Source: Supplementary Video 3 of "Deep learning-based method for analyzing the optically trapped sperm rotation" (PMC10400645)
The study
The authors hold single human sperm in an optical trap (532 nm laser, 100x oil objective, NA 1.4), film them under LED light with a 163 frames per second camera, and use a trained neural network (U-Net++) to separate the sperm head from the background. An ellipse fitted to the head outline gives its projected orientation in each frame.

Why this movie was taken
It appears to be the network's greyscale output for one trapped sperm, not the raw microscope image. There is no fluorescent marker: white is what the network assigns to the sperm head, black is background, and grey is intermediate output. Single panel, a small region around the trap centre. Which sperm, laser power and storage condition are not stated. No clock or scale bar is visible; playback speed relative to real time is unknown, and many frames are repeats. Human sperm heads are about 4–5 µm long and 2.5–3.5 µm wide.

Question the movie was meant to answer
What do the outline, shape and projected orientation of the segmented head do over time while the sperm is held in the trap?

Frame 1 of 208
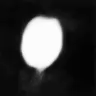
A single human sperm is held in the laser focus, and the network has reduced it to the part that reports its motion here: the head. In human sperm generally, the head is a flattened paddle packed with condensed, protamine-bound DNA, capped in front by the acrosome and joined at the neck to a mitochondria-wrapped midpiece and a long flagellum. Dynein motors burn ATP to slide the flagellum's microtubules and bend it. In a free cell that beat drives the sperm forward and often rolls it, while the head swings in reaction. The trap opposes the forward swimming but still lets the head rock, tilt or roll, so its changing outline can reveal the forces from the beat, mixed with optical torque and Brownian motion.

At this moment the head presents a broad oval, only about 1.3 times longer than wide, so it is probably lying nearly face-on to the camera. Its rear end narrows to a point that continues as a faint, low-confidence streak, most likely the neck and start of the midpiece, which places the acrosomal end opposite. The shallow dent at that front end may be segmentation error rather than acrosome shape. One frame cannot show whether the flagellum is beating.

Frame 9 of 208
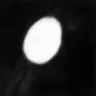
The head has turned within the image plane by about 13°, its front swinging to one side and its rear to the other. It also looks about 14% narrower and 10% shorter, giving a length-to-width ratio near 1.4. In the raw companion video of this same cell the front is now pointed where it was rounded, as a flattened paddle would look after rolling partly toward its edge. The shorter outline probably reflects focus instead, because the network's edge follows the bright diffraction fringe around the head, and that fringe has thinned.

The faint paired streaks are the bright fringes flanking the dark proximal tail. In the raw view the tail slants at about 30° in both images, so the head has swung into line with the tail rather than turning with it as one rigid rod.

Free neighbours moved only a few microns between images, so one step probably lasts tens of milliseconds. Brownian motion would turn a body this size only about 3–4° in that time, so flagellar force or optical torque is likelier. The front dent and rear point have gone, which favours segmentation or viewing angle over lasting features.

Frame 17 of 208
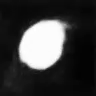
The head leans 5–10° further in the same direction, and its centre has slid about 0.3 µm toward the rear. Its outline is nearly a fifth wider but also about 12% longer, so the length-to-width ratio falls only slightly, to about 1.3. Roll toward face-on would widen a flat paddle without lengthening it, so defocus must contribute: in the raw companion video the bright fringe that the network traces has thickened around the whole head. The front there is rounder than before, so some roll back toward face-on remains probable.

The trap confines the head without locking its orientation. Weaker or redirected flagellar thrust could let the trap draw it rearward, and optical force could contribute.

The tail still runs nearly along the head's axis, although only a faint streak to one side of the rear marks it here. The brighter wisp at the front is background: a stationary speck lies just beside it in the raw view, so it does not weaken the front–rear assignment.

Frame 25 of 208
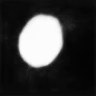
The sperm head has swung back within the image plane, reversing the earlier turn: its long axis is now roughly 15–20° more upright relative to its last position, near where it started. Its length and width have changed by only 2–3% (ratio about 1.25), so this looks like yaw with the paddle staying close to face-on, and there is no clear sign of roll.

The head's centre has also moved about 0.2 µm toward its front and 0.3 µm to the side. Side-to-side flagellar forces pulling the head around inside the trap could produce both, with optical forces restoring it. Brownian rocking is unlikely to turn it this far within one short step, but one reversal does not establish a beat.

The front wisp has faded to a faint patch that stayed put while the head turned away, as expected for background. The tail streak is almost lost, and in the raw companion video the tail itself has blurred, so the proximal flagellum has probably tilted out of the focal plane. The rear notch has also gone, so it was probably not a fixed feature of the head.

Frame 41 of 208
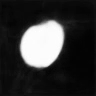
The sperm head has swung back toward the lean it held before the last reversal, so the trap is still leaving it free to yaw. It first narrowed by about 7% while staying nearly upright, perhaps a small roll, then its fitted outline leaned over by about 22°. Some of that angle comes from an oblique dent at the front: in the raw companion video the head turns only about 10° and the tail about 7°. It has now swung both ways, as side-to-side flagellar force could cause, with optical torque an alternative, but two swings do not establish a rhythm.

The head also looks about 5% shorter, its front edge having receded while its rear edge barely moved. In the raw view the bright fringe dims along part of the front, where the dent lies, so the network has probably missed that edge. A slight pitch of the front out of focus could dim it, but nothing shows a change in the acrosome.

Faint paired streaks reappeared behind the rear during the narrowing and persist weakly. They flank the tail as it returns to focus, which supports the front–rear assignment.

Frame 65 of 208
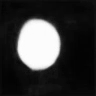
The sperm head has made its largest swing so far, reversing its yaw again. It first leaned about 10° further, eased back by 10°, then turned roughly 40° in one step to stand upright or slightly past, with its centre about 0.3 µm to the side. At full lean, paired fringes of the tail ran from its rear, slanted the same way. The faint traces now lie behind the upright rear, so neck and proximal tail turned with the head, strengthening the front–rear assignment.

This favours a flagellar side force or optical torque over Brownian rocking. Thermal motion would need around ten seconds to turn a body this size that far, whereas free neighbours in the companion video swim only a few microns in such a step. That video also shows this cell's flagellum changing its curvature from image to image, so the flagellum is active.

The front blurred at full lean, then the outline lengthened by about 8% and shortened again, with the front now smooth and the ratio near 1.2. The earlier dent was therefore probably tilt or segmentation error, not an acrosome change. The tail has faded as it did at the previous upright swing, probably by tilting out of focus.

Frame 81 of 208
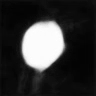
The sperm head has reversed its yaw again, and the path suggests that roll and yaw can occur in sequence. It first stayed nearly upright and narrowed by about 13%, gaining almost no length (ratio near 1.4). It then broadened by about 9% while leaning over by roughly 20°. A flat paddle rolling partly edge-on and back would do this. The raw companion video supports it: the front is sharply pointed while narrow and rounded afterwards, and human sperm heads are thinnest toward the acrosome.

Paired streaks, the fringes of the tail, ran straight back from the upright rear, then slanted the same way as the leaning head. In the raw view the tail turned only about 8° against the head's 20°, so the neck probably flexed or the flagellum bent. Flagellar force could drive the combined motion, though optical torque could contribute.

The rear point has returned, but it sits where the head's fringe meets one fringe of the tail, beside rather than at the neck insertion. The front dent has also recurred with the lean, which suggests defocus or missed segmentation rather than acrosome loss.

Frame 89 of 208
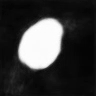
The sperm head has leaned about 10° further and its outline has lengthened by about 10%, while its width has fallen only about 3% (ratio near 1.4). Most of the added length is at the front, where the flat, dented edge has become a smooth taper with a shallow waist on one flank. In the raw companion video the head itself is now pear-shaped, with a narrow dark front that was broad before. Human sperm heads look oval face-on and pear-shaped from the side, so the paddle has probably rolled away from face-on; the network's broad outline hides much of that change. The last narrowing came with the head upright, so roll does not seem tied to one yaw angle. The recovered length probably reflects a front edge that the network had missed, with pitch back toward the image plane also possible.

The tail has swung about 12° the same way as the head, so turning of the whole cell explains most of this. Flagellar force could drive it, and optical torque remains possible.

The front is smooth despite the lean, so the dent is not a simple consequence of leaning.

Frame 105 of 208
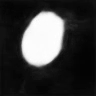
The sperm head first swung upright by about 16°, then leaned back by only about 6°, moving forward in the trap only during the second step. In the first step its centre barely moved while the outline became about 12% wider and slightly shorter, and the raw companion video shows a broad, softly focused oval, as roll toward face-on would give. It then narrowed by 11% and lengthened by 8%, reaching a ratio near 1.4. Roll alone cannot lengthen the outline, so pitch, sharper focus of the front or segmentation also contributes.

The centre advanced about 0.45 µm toward the acrosomal end, the direction flagellar thrust would push it against the trap, although an optical restoring force could also do this.

While the head swung upright, the tail kept a slant near 28°, about 12° off the head's axis. The neck therefore flexed or the flagellum bent, rather than head and tail always turning together.

The tail has now almost vanished behind the head, and in the raw view it is out of focus. It faded in the same way at frames 25 and 65, so the gaps are equal: a first hint of a repeating out-of-plane beat.

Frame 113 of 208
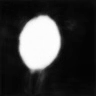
The sperm head has undone its last excursion, yawing about 11° back toward upright while its centre slid about 0.4 µm rearward and 0.2 µm to the side. The trap may have pulled it back as flagellar thrust eased, or a bend reversal may have redirected the thrust; the slide is larger than Brownian motion should give in so short a step. The outline is only about 4% wider and 4% shorter (ratio about 1.3). In the raw companion video the head's own width is unchanged and its front still narrows, so there is no good evidence for roll in this step.

The tail has come back into focus after fading. The paired streaks are its two bright fringes, just under 1 µm apart, and they run straight back from the rear within a degree or two of the head's axis, so head and proximal tail are now aligned. The rear point sits on one of these fringes, off the midline, so it does not mark the neck insertion itself.

The front-side patch stayed put as the head left it, and the angular corner beside it vanished. Background may therefore have exaggerated the previous lean and length.

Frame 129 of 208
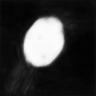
The sperm head has leaned over again, and the proximal tail has swung with it and further. The head first narrowed and shortened by about 5%, with little yaw, then turned about 12°, its centre ending about 0.3 µm away. The tail traces were nearly upright until that turn, then swung at least 1 µm the other way at their far end. A body pivoting around the trap would move its front and tail oppositely like this. In the raw companion video, however, the tail turned about 26° while the head turned 12°, so rigid rotation explains only half of it. The neck must have flexed or the flagellum bent, and the wider view shows the flagellum curving beyond the head. Flagellar force is therefore a good candidate for turning the head, although optical torque may add to it.

The traces now fan out more than 1 µm wide because the fringes beside the tail have broadened, as slight defocus would cause; they are not the midpiece's own width. The front dent has returned, where the network is uncertain. Faint spots inside the head reflect network confidence and cannot be read as nuclear vacuoles.

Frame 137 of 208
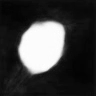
The sperm head has slid about 0.4–0.5 µm rearward in the trap while leaning roughly 5–8° further. The trap pulling it back as flagellar thrust eased would fit, as would a change in beat direction; Brownian motion alone would be expected to move it much less in one short step.

The tail has swung about 11° the same way, again more than the head, and now lies nearly 10° off the head's axis. This supports neck flexion or flagellar bending.

The outline also looks about 12% wider and 7% longer, although in the raw companion video the head's own width hardly changes. The bright fringe that the network traces has thickened, so defocus explains most of the apparent growth; osmotic swelling is unlikely, since the size has repeatedly risen and fallen. The front inside the fringe is broad, so the paddle is probably still close to face-on.

The returned rear point lies beside the tail, where the fringe of the head meets that of the tail, so it does not locate the neck. The front dent persists despite the longer outline and matches a dim stretch of the front fringe, which favours segmentation error over pitch.

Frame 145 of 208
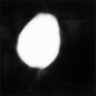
The sperm head has yawed back toward upright by about 13° and moved about 0.5 µm, partly forward and partly to the side, undoing the last lean and rearward slide. Flagellar thrust pushing it forward against the trap would fit, as would a restoring optical force after the previous displacement.

This reversal now looks rhythmic. The tail faded behind the head at frames 25, 65 and 105 and has done so again here, at the same interval of five distinct images. Three of those four fadings came with a forward move from a rearward position. A flagellum that swings out of the focal plane once per cycle while its push on the head changes would do this. The images may skip beats, so the true frequency is unknown.

Length and width have changed by only about 2% (ratio near 1.35), but the front now tapers above a broad rear, and the raw companion video shows the head's own front narrower. A slight roll away from face-on probably explains this.

Only a short, slightly curved trace leaves the rear, nearly along the head's axis. It is the fringe beside the blurred tail, so the large tail angle seen before has probably relaxed.

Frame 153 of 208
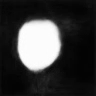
The sperm head has become about 7% shorter and 4% wider in outline (ratio near 1.2) while sliding about 0.3 µm rearward in the trap and turning about 8° more upright. The front ends in a flat, blurred band. In the raw companion video the front fringe is dim there but the head is broad from front to rear, so the paddle is probably close to face-on and the network has missed part of its front edge. Pitch of the acrosomal end out of focus could have dimmed it. Earlier shortenings reversed, so acrosome loss is unlikely.

The compact trace has given way to a faint fan. In the raw view this is the proximal tail returning to focus on the opposite side of the head's axis, about 10° past upright while the head still leans the other way by nearly 10°. The neck has therefore flexed or the flagellum bent by roughly 20° relative to the head. Such a crossing is what a beating flagellum would do, and its changed push could let the trap draw the head back.

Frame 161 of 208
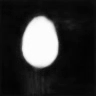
The sperm head has rolled away from face-on while advancing slightly, about 0.15 µm, in the trap. Its outline is about 16% narrower with almost no change in length (ratio now about 1.4), and its front tapers above a broad rear. The raw companion video shows the same thing more strongly: the front has gone from broad to sharply pointed, as a flat paddle seen obliquely would look. Human heads average about 3.2 µm wide and 2.0 µm high (PMC8940907), so a start near face-on would make this a roll of very roughly 45°. The outline understates it, because the fringe adds a margin on every side. Yaw changed by only about 7°, with the axis now close to upright, so roll looks separable from yaw. Flagellar force could both roll the head and push it forward, with optical torque an alternative.

The front is sharp again, yet the length lost earlier has not returned, so the blurred, flat front was probably missed segmentation or defocus more than pitch.

Several faint streaks run straight behind the rear. They follow the fringes of a tail now lined up with the head to within a few degrees, so the earlier neck angle has gone; their nearly 2 µm spread is diffraction, not midpiece width.

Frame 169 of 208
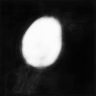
The sperm head has yawed again, leaning over by about 18°, and this time it pivoted almost in place. Its centre moved only about 0.2 µm, so the trap held its position while leaving its angle free. That points to a turning torque without much net push: a sideways flagellar force balanced by the trap could supply it, as could optical torque. Brownian rotation is too slow to do this in one short step.

The faint tail traces swung the other way behind the pivot, by about 1 µm at their far end. In the raw companion video the tail turned about 24° against the head's 18°, so rigid rotation explains most of it and any extra bending at the neck is small. The whole broad band tilted with the head because it follows the fringes of the tail.

The outline is about 7% wider with hardly any change in length. The raw view shows the front blunter and no longer sharply pointed, so the paddle has probably rolled partway back toward face-on as it yawed.

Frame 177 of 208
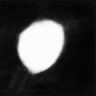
The sperm head has slid about 0.3 µm rearward while leaning a further 9° or so. Weaker or redirected flagellar thrust could let the trap draw it back, though optical torque could contribute. The posture repeats the leaning, rearward position of frame 137, which came one five-image cycle earlier; the similar positions at 17, 57 and 97 fit the same spacing. Lean and slide need not be rigidly coupled, because the previous turn happened almost in place.

The outline is about 11% wider and 5% longer (ratio near 1.25), but in the raw companion video the head's own size barely changes while the bright fringe thickens. Defocus and the angular front shoulders, one beside the background patch, therefore account for most of the growth, and a small roll toward face-on is possible but not shown.

The tail has turned about 13°, slightly more than the head, and now lies about 6° off its axis. Its broad band has sharpened into two fringes just under 1 µm apart. The rear point lies beside the tail, at the edge of the head's fringe, so it does not mark the neck. This tail swing is small enough that mostly rigid turning could explain it.

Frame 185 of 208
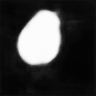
The sperm head has moved about 0.6 µm, mostly toward its acrosomal end, while yawing about 7° back toward upright, undoing the last rearward slide and much of its lean. Flagellar thrust against the trap would fit, as would an optical restoring force. The head advanced in the same way at frames 105 and 145, and each time the tail faded from view, as it has here, so the advance and the out-of-focus tail recur together every five images. An out-of-plane flagellar beat or a roll of the whole cell could link them, though the images may skip cycles.

The outline is now pear-shaped, about 5% narrower and 4% longer (ratio about 1.4), with a shallow waist on one flank. The raw companion video shows the same waist in the head itself, with a narrow dark front, so this is not a segmentation error; the paddle has probably rolled away from face-on. The angular front shoulders have gone, so segmentation probably did exaggerate the previous width.

The paired streaks have faded to a diffuse patch behind a flattened rear. The raw view shows the tail still there but blurred, so it has tilted out of focus and its angle cannot be measured.

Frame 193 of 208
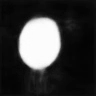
The sperm head has slid about 0.4 µm rearward in the trap while yawing about 12° back toward upright. Weaker or redirected flagellar thrust could let the trap draw it back, with optical force assisting. A rearward slide also followed the forward surges at frames 105 and 145, each with an upright turn, so this step repeats a sequence: forward with the tail out of focus, then back and more upright as the tail returns.

The outline is also about 8% shorter at nearly the same maximum width (ratio near 1.25), and its front is blunt, with a blurred band along one side. In the raw companion video the head's front has broadened and the waist has gone, so the paddle has probably rolled back toward face-on. The network's outline hides most of that, because the fringe that it follows was already wide. The lost length may be front edge that it missed, or slight pitch.

Paired streaks have returned straight behind the rear, one rooted at a small rear point; they are the fringes of a tail back in focus. The tail runs almost upright, about 9° off the head's axis, so it is roughly aligned with a slight bend at the neck.

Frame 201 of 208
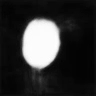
The sperm head has rolled away from face-on while the trap held its position and yaw almost steady. Its outline is about 10% narrower and 4–5% shorter (ratio now near 1.33), and its centre moved only about 0.1 µm. In the raw companion video the head's front is pointed where it was broad, which supports roll strongly. Had it begun face-on, typical head dimensions (PMC8940907) would make this a roll of roughly 35–40°. This again separates roll from yaw and sliding. Flagellar or optical torque could drive it; Brownian rotation would rarely reach this in one short step.

The outline's front is blunt and blurred although the raw head is pointed there, so the network has smoothed over the tip and the lost length need not mean pitch. The front notch and the dented flank beside the background patch are likewise segmentation errors rather than acrosome changes.

Paired streaks still run straight behind the rear, now about 0.6 µm apart, with the rear point at one root. They flank a straight proximal tail that has kept its direction while the head rolled, and no new bend appears here.

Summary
A single human sperm stays confined in the laser focus while its head keeps changing posture. In sperm generally, dynein bends the flagellum, and the reaction rocks and pushes the flat, DNA-packed head; the trap adds restoring force and torque. Here the head yawed back and forth through about 50°. It leaned by frame 17, swung back by 25, leaned again by 41–57, and made its largest turn, about 40°, by 65. Later leans came at 129–137 and 169–177, each followed by a return. Its centre slid mostly 0.2–0.6 µm per step, as between 137 and 145 and between 177 and 185. Repeated narrowing reflects roll: the raw companion video of the same cell shows a pointed front at 9, 73, 161 and 201. The changes repeat every five distinct images. The tail fades out of focus at 25, 65, 105, 145 and 185, usually as the head moves forward from a rearward position. The companion views also show the flagellum changing curvature, so it is beating. By frame 201 the outline had returned close to its starting angle and proportions, so there is no sign of lasting swelling or acrosome loss.

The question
The movie answers the question largely. The trap holds the head's centre within about 0.7 µm while leaving its projected angle free: compare frames 1, 65, 129, 161 and 201, and the near in-place turn between 161 and 169. The outline stays a broad oval, sometimes pear-shaped, with a length-to-width ratio of about 1.2 to 1.4. It follows the bright diffraction fringe around the head, so it is larger and blunter than the head itself. That makes roll look smaller than it is, lets defocus mimic growth, and may make the micron distances underestimates. Front dents and angular corners came and went with this fringe. There are 26 distinct images, each held for eight frames. Free neighbours swim about 1–4 µm between images, so a step probably lasts tens of milliseconds. Brownian turning would then be only a few degrees per step, far below the swings seen. Flagellar force and optical torque remain, and the bending tail favours the flagellum. The exact frequency cannot be given, because the images may skip beats.

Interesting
Lean, position, outline size and tail sharpness share a five-image rhythm; for tail sharpness it explains three quarters of the variance. Confidence is fairly high for the rhythm and low for its source, which could be the beat, the roll or an alias of either. Human sperm held horizontally in other traps roll at about 8 Hz (PMC9790903). The unthinned 163 frames per second recording would settle it.

The head rolled repeatedly between face-on and oblique views and never settled edge-on. Red blood cells, also flattened, turn their plane parallel to the beam in a trap (PMC9867239), so the flagellum or a nearby surface may be resisting optical alignment. Confidence is moderate for the posture and low for the cause. Immotile sperm at several heights and laser powers would test it.

The neck or proximal flagellum flexes. The tail turned about 26° while the head turned 12° by frame 129, and it crossed to the other side of the head's axis by 153, nearly 20° off. At 161 and 169 the two were aligned to within a few degrees. Confidence is moderate, since the angles come from the companion video. A labelled midpiece filmed at high speed would separate neck flexion from flagellar bending.

